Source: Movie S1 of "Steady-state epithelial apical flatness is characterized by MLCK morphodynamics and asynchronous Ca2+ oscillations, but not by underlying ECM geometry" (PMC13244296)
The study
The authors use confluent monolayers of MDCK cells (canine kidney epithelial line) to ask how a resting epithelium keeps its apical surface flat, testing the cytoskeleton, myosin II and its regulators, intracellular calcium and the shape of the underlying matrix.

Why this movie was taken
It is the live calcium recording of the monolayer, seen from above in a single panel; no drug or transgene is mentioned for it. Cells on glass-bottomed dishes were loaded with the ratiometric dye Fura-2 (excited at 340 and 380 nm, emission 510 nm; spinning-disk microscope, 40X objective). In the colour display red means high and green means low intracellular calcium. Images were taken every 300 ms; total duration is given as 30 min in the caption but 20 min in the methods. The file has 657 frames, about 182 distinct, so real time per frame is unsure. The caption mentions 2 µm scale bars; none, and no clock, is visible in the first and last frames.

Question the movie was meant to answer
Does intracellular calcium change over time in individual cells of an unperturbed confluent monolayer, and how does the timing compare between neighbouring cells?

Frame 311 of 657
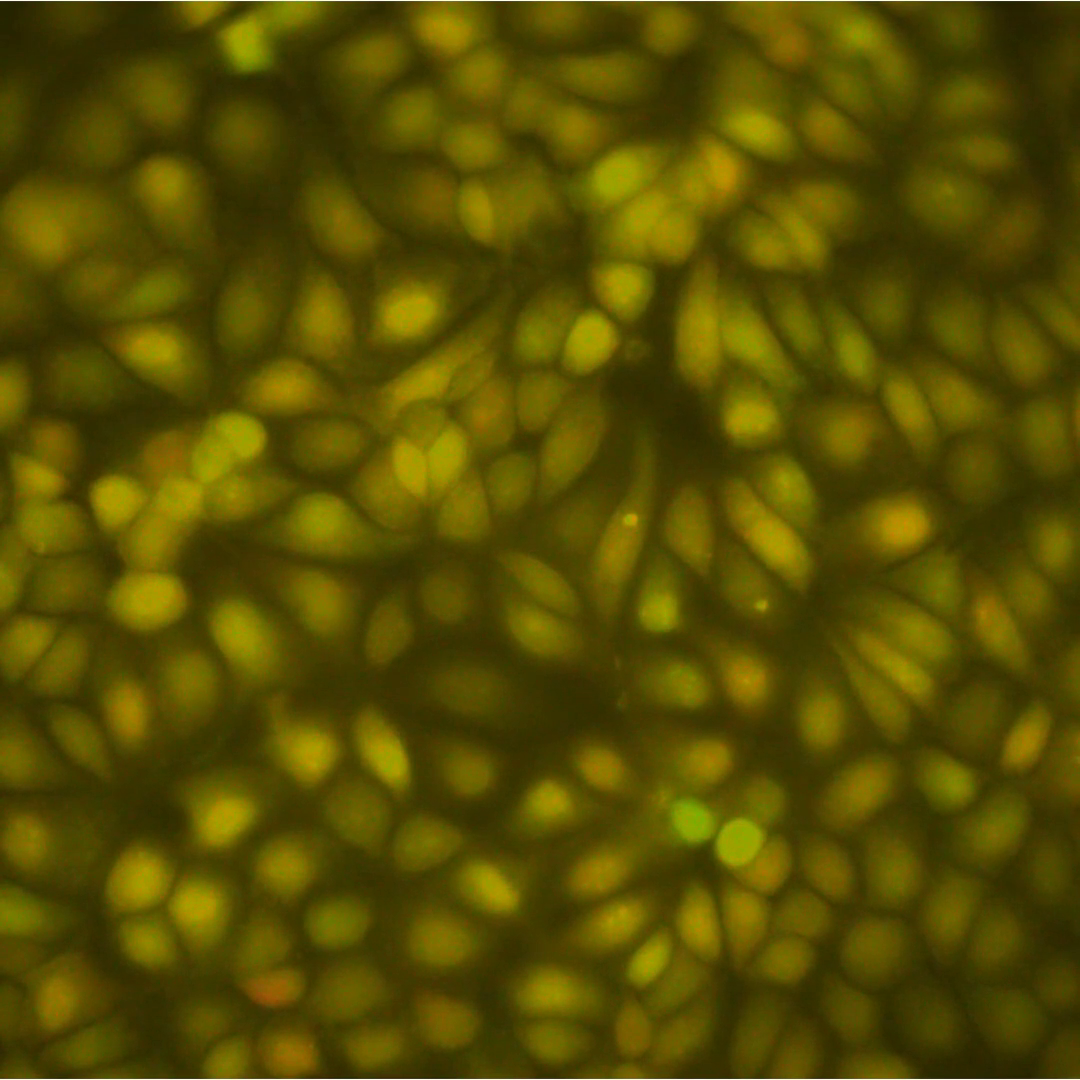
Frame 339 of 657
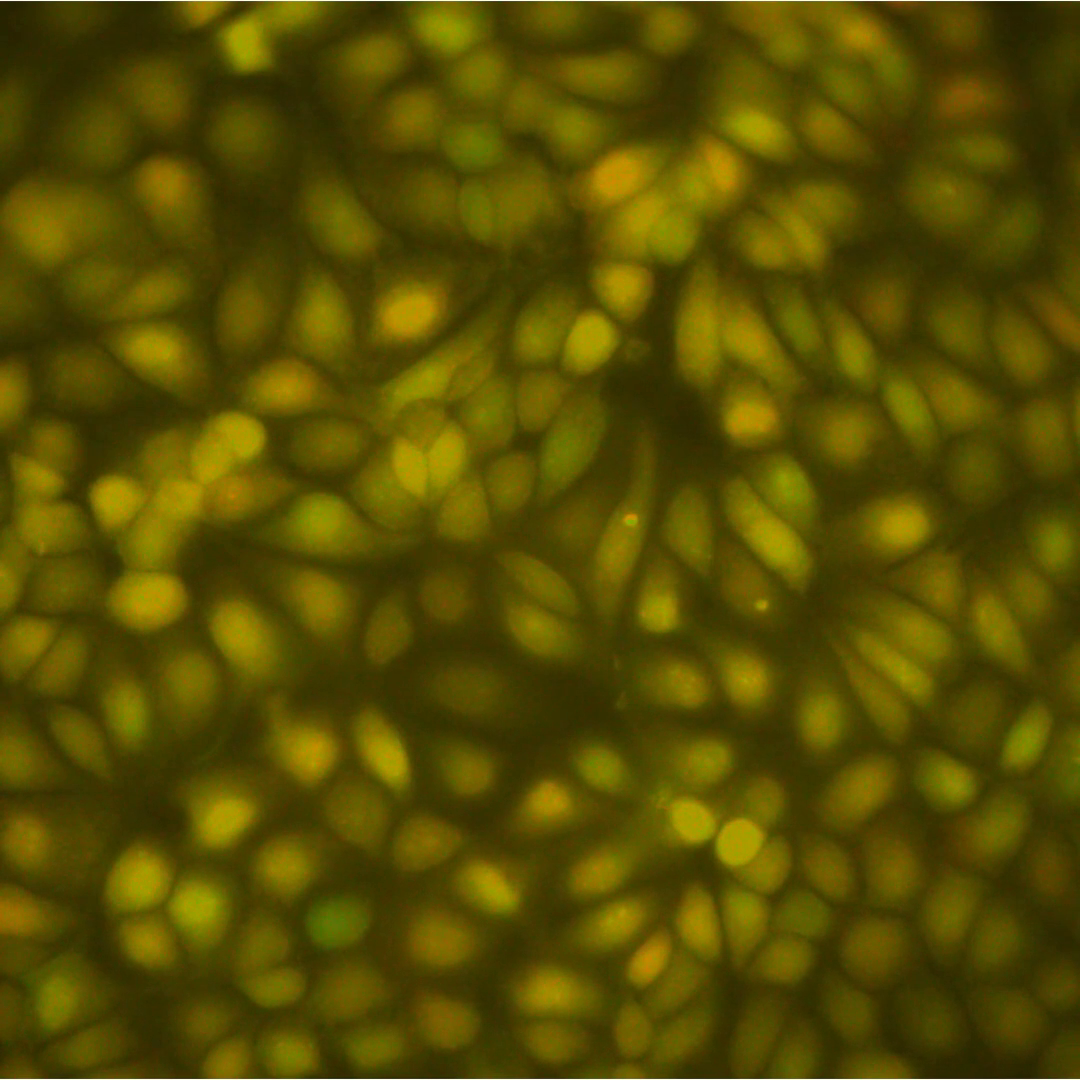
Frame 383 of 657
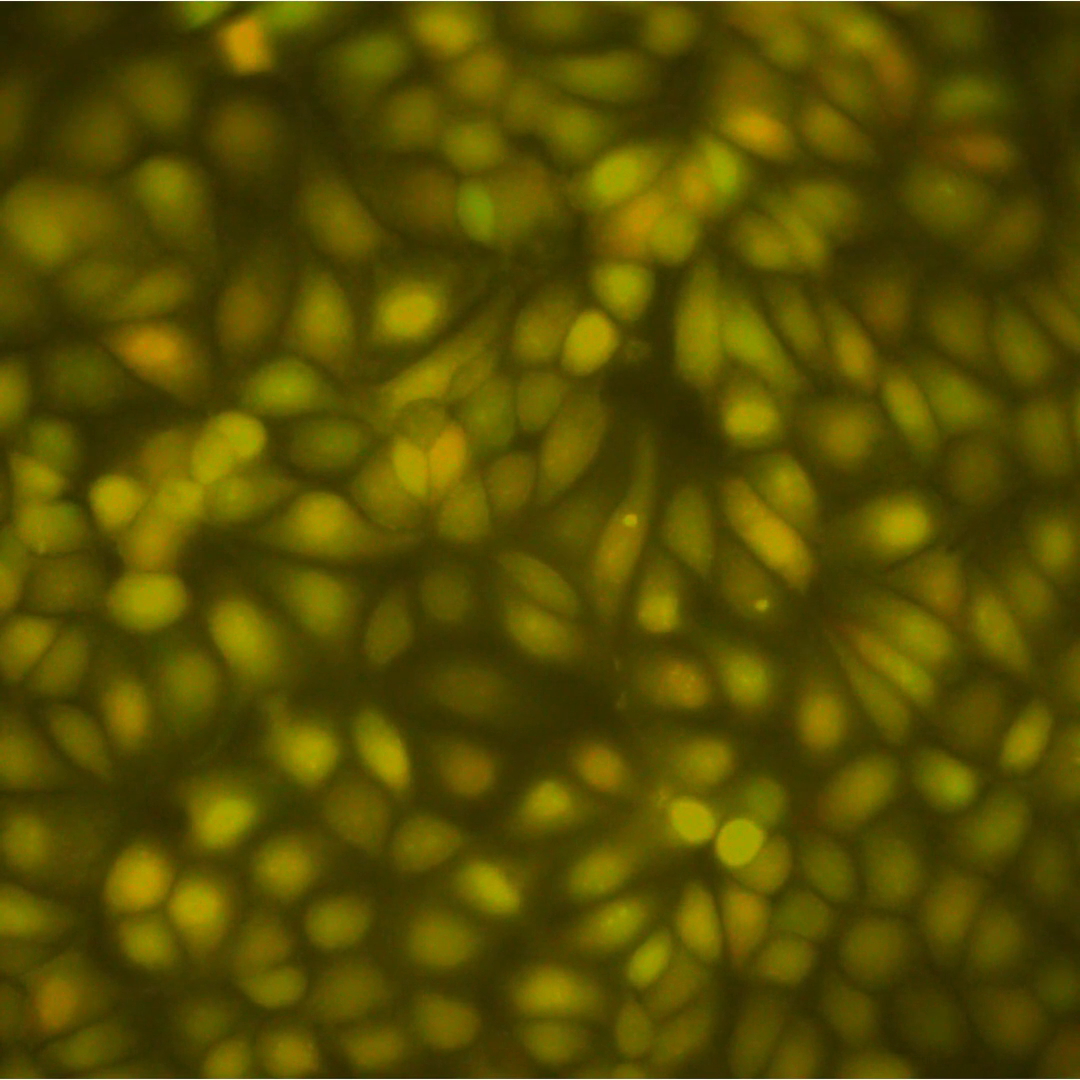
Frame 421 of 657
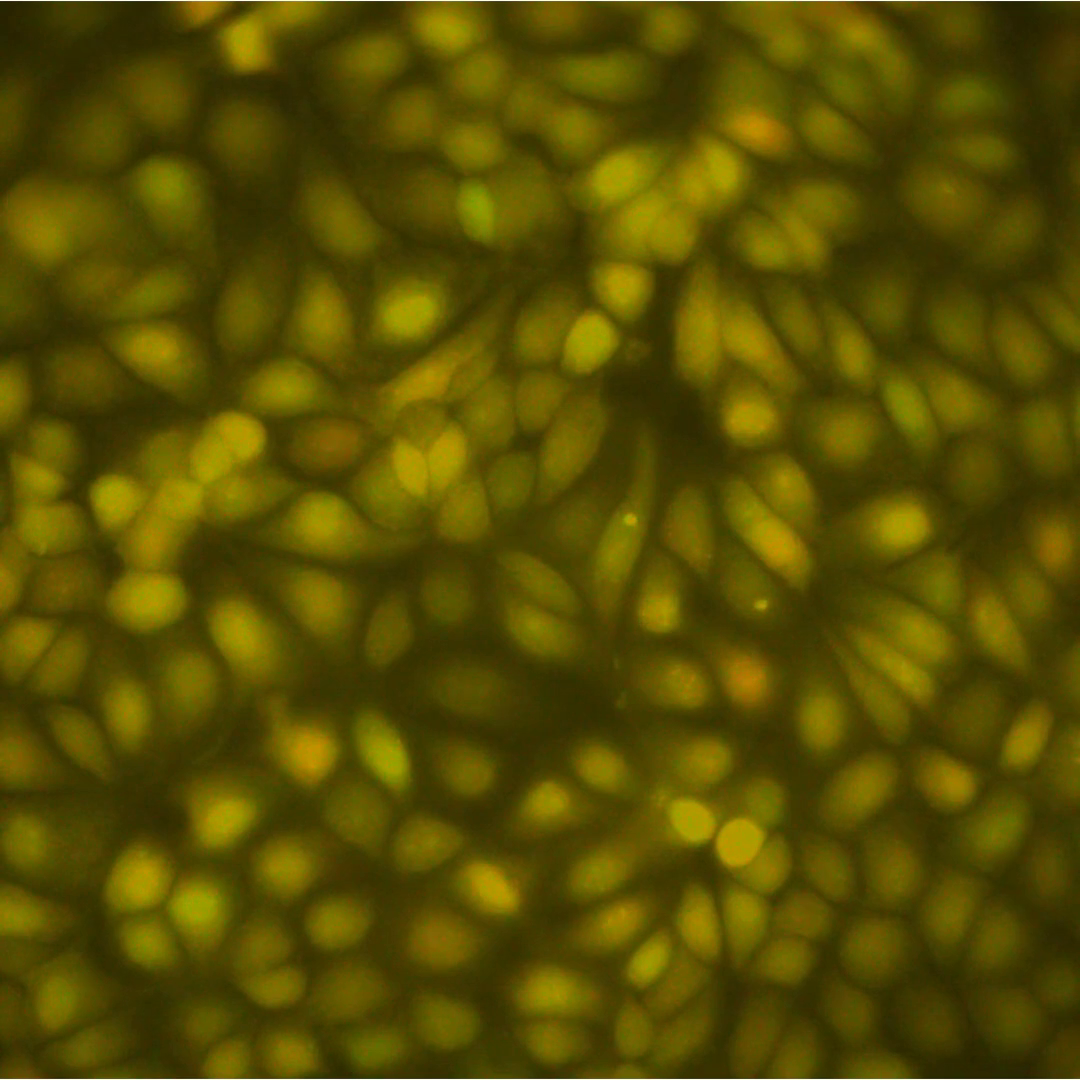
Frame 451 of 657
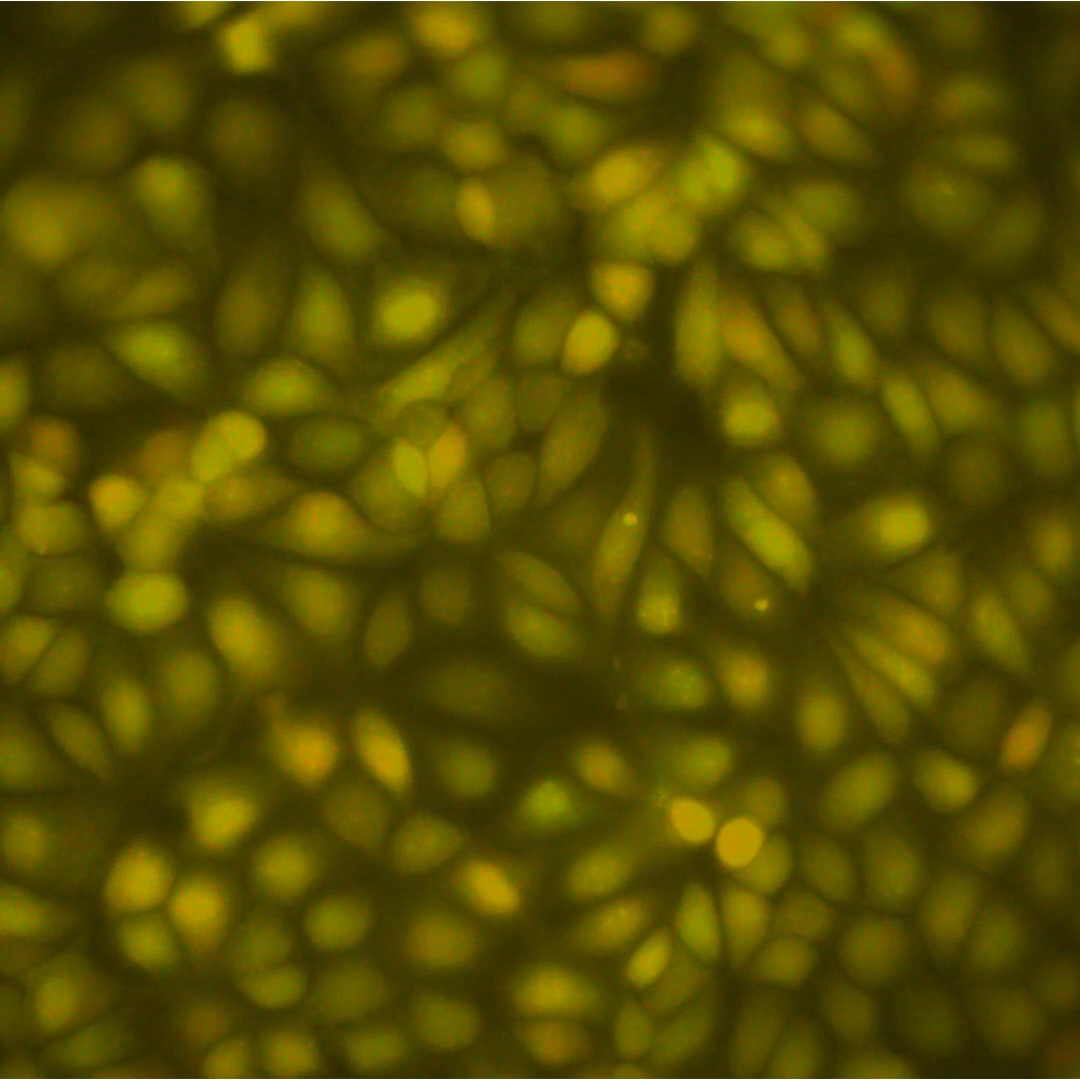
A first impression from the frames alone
Firing cells transiently lose total dye signal while keeping their outline. The oval cell was clearly dimmer at 335-339, when its calcium was already low, and brightened over the next images; the slender cell was dim at 601-613. Fura-2's 380 nm signal should rise when calcium falls, so low ratio with low total signal is not what calcium alone would give. Recovery argues against bleaching or dye loss. Brief thinning, swelling or a shift in focus of the cell would fit, and would matter for a paper on apical flatness, because a transient might move the apex without changing the outline seen from above (inference). Display blending or background subtraction remains a serious alternative.

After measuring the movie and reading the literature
Dimming after red flashes: timing artefact more likely
Some kidney cells really do dim for a few images after flashing red in this calcium movie, but in practically every measured cell, even quiet ones, the colour of one image goes with a change in brightness across it, which points more to how the two channels were sampled or displayed than to cells changing thickness, although the movie alone cannot prove the cause.

The cause cannot be settled here: raw 340/380 images, time stamps and an isosbestic or side-view recording are missing, and there is one movie.

Seen: some MDCK cells dim after a red flash. The oval cell flashes at 317-329; in the next image background-subtracted red and green are 0.67 and 0.73 of the preceding images, and both recover over about five images beside a steady neighbour. The loss stays within its outline. But the claim is narrower than the first reader's. Both colours fall below baseline in 19 of 36 strong events, below 0.95 in 11, and the slender cell loses red while green holds or rises. Codec, drift, bleaching, gamma and channel mixing do not explain it.

Also seen: the colour of an image goes with a brightness change across it. Brightness after minus before is lower for red and higher for green in 153 or 154 of 154 ROIs at every channel weighting, even either channel alone, and in all 48 quiet ROIs. Shuffled images give 51%, and cell-free patches 65 of 105. Red resembles the previous green more than the next in 153 of 154; past green predicts red (R2 0.70), future green does not (0.11).

Inferred: a height, volume or focus change that follows strong transients is a poor account of a two-way rule present in cells that never fire. More likely (about 55%), red and green sample much the same signal at different times with the difference exaggerated. The dimming would then be the event itself, and red and green its fall and recovery. If so, these colours cannot be read directly as high and low calcium.

Against this: the simplest one-signal model fits only partly (0.64 against 0.96 ideal). Green partly returns after a red image, and red rises before falling, as true opposite 340/380 changes would do. A simulated dye drop proportional to each calcium excursion gives the same asymmetry. Field-wide flicker shows no one-image delay. A real dye-signal change therefore keeps about 17%, and unidentified display processing a similar share.

The paper plots six cells' ratios only, near 1.00, and gives no total signal or channel timing in the passages read. The reviewer already called the calcium evidence correlative. The nearest opened paper, PMC10945702, describes single-cell transients in confluent MDCK with other sensors. I found no report of this effect; what is left as new is a caution about this movie.

Deciding test: time-stamped raw 340 and 380 nm images with a 360 nm or inert-dye channel.

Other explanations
1. Real calcium-linked change of the cell's dye signal (height, volume, focus or dye property), about 17%. For: confined to cells and nearly absent from cell-free patches; recovers; the simulation fits the asymmetry; true opposite channel changes explain the rise-then-fall of red naturally. Against: same rule and similar strength in quiet cells and in both directions (48 of 48); both channels <0.95 in only 11 of 36 strong events. Spreading or defocus in particular: rings around 5 dimming cells show loss or no clear gain; exception, the oval's 4-8 px ring, red +1.0 with green -1.5 at 331. Inference: the hazy picture looks wide-field, where a volume change within a fixed outline should not alter column-integrated dye.
2. Other display processing (temporal filter, hue/intensity-coded ratio, nonlinear contrast), about 18%. For: red depends on several earlier images with decaying weight. Against: not identified; gamma 1-2.2 or linear mixing 0-0.2 do not remove the loss.
3. Ordinary calcium undershoot only, about 8%. For: red falls more than green; cells 11 and 81 and the slender cell lose red with green roughly steady or up. Against: green should rise; both fall in 19 of 36 events, for several images in the oval and cells 97, 120, 101.
4. Codec, drift, bleaching, saturation, about 2%: codec refresh changes <=2 levels at cell scale against 11-19 for real image changes; recovery and unsaturated values.

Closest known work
Nearest opened: PMC10945702 (passages): single-cell calcium transients in confluent MDCK. Same: cell type and spontaneous single-cell transients. Different: genetically encoded biosensors, prostaglandin release; no Fura-2 dimming in the passages read.
PMC13244296 (source, opened): same movie, ratio only.
PMC7322130 (passages opened): background subtraction error can distort Fura-2 340/380 ratios; same class of caution, but not channel timing.
PMC8563851, PMC10380586 (openings only, not opened): mention of 360 nm isosbestic measurement; calcein volume and Fura-2 calcium in corneal epithelium.
Left as new: only the warning about this movie, that its colour goes with the change in cell brightness. Searches found no report of it. From memory only: isosbestic Fura-2 has been used to follow epithelial cell volume, so a real version would be a new case of a known kind.

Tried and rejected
Codec refresh, drift, bleaching, saturation. Gamma and channel mixing. Spread or defocus by rings. Exact 'red = previous green' identity: only partial. Ordinary one-image sequential-exposure delay with true 340/380: cannot keep both channels low for 3-5 images (inference). One-step prediction of summed brightness: depends on channel weight (R2 0.63 at equal weights, 0.08 at green weight 0.7 in quiet cells; sign reverses at >=0.8), so it was replaced by the weight-free before/after comparison.

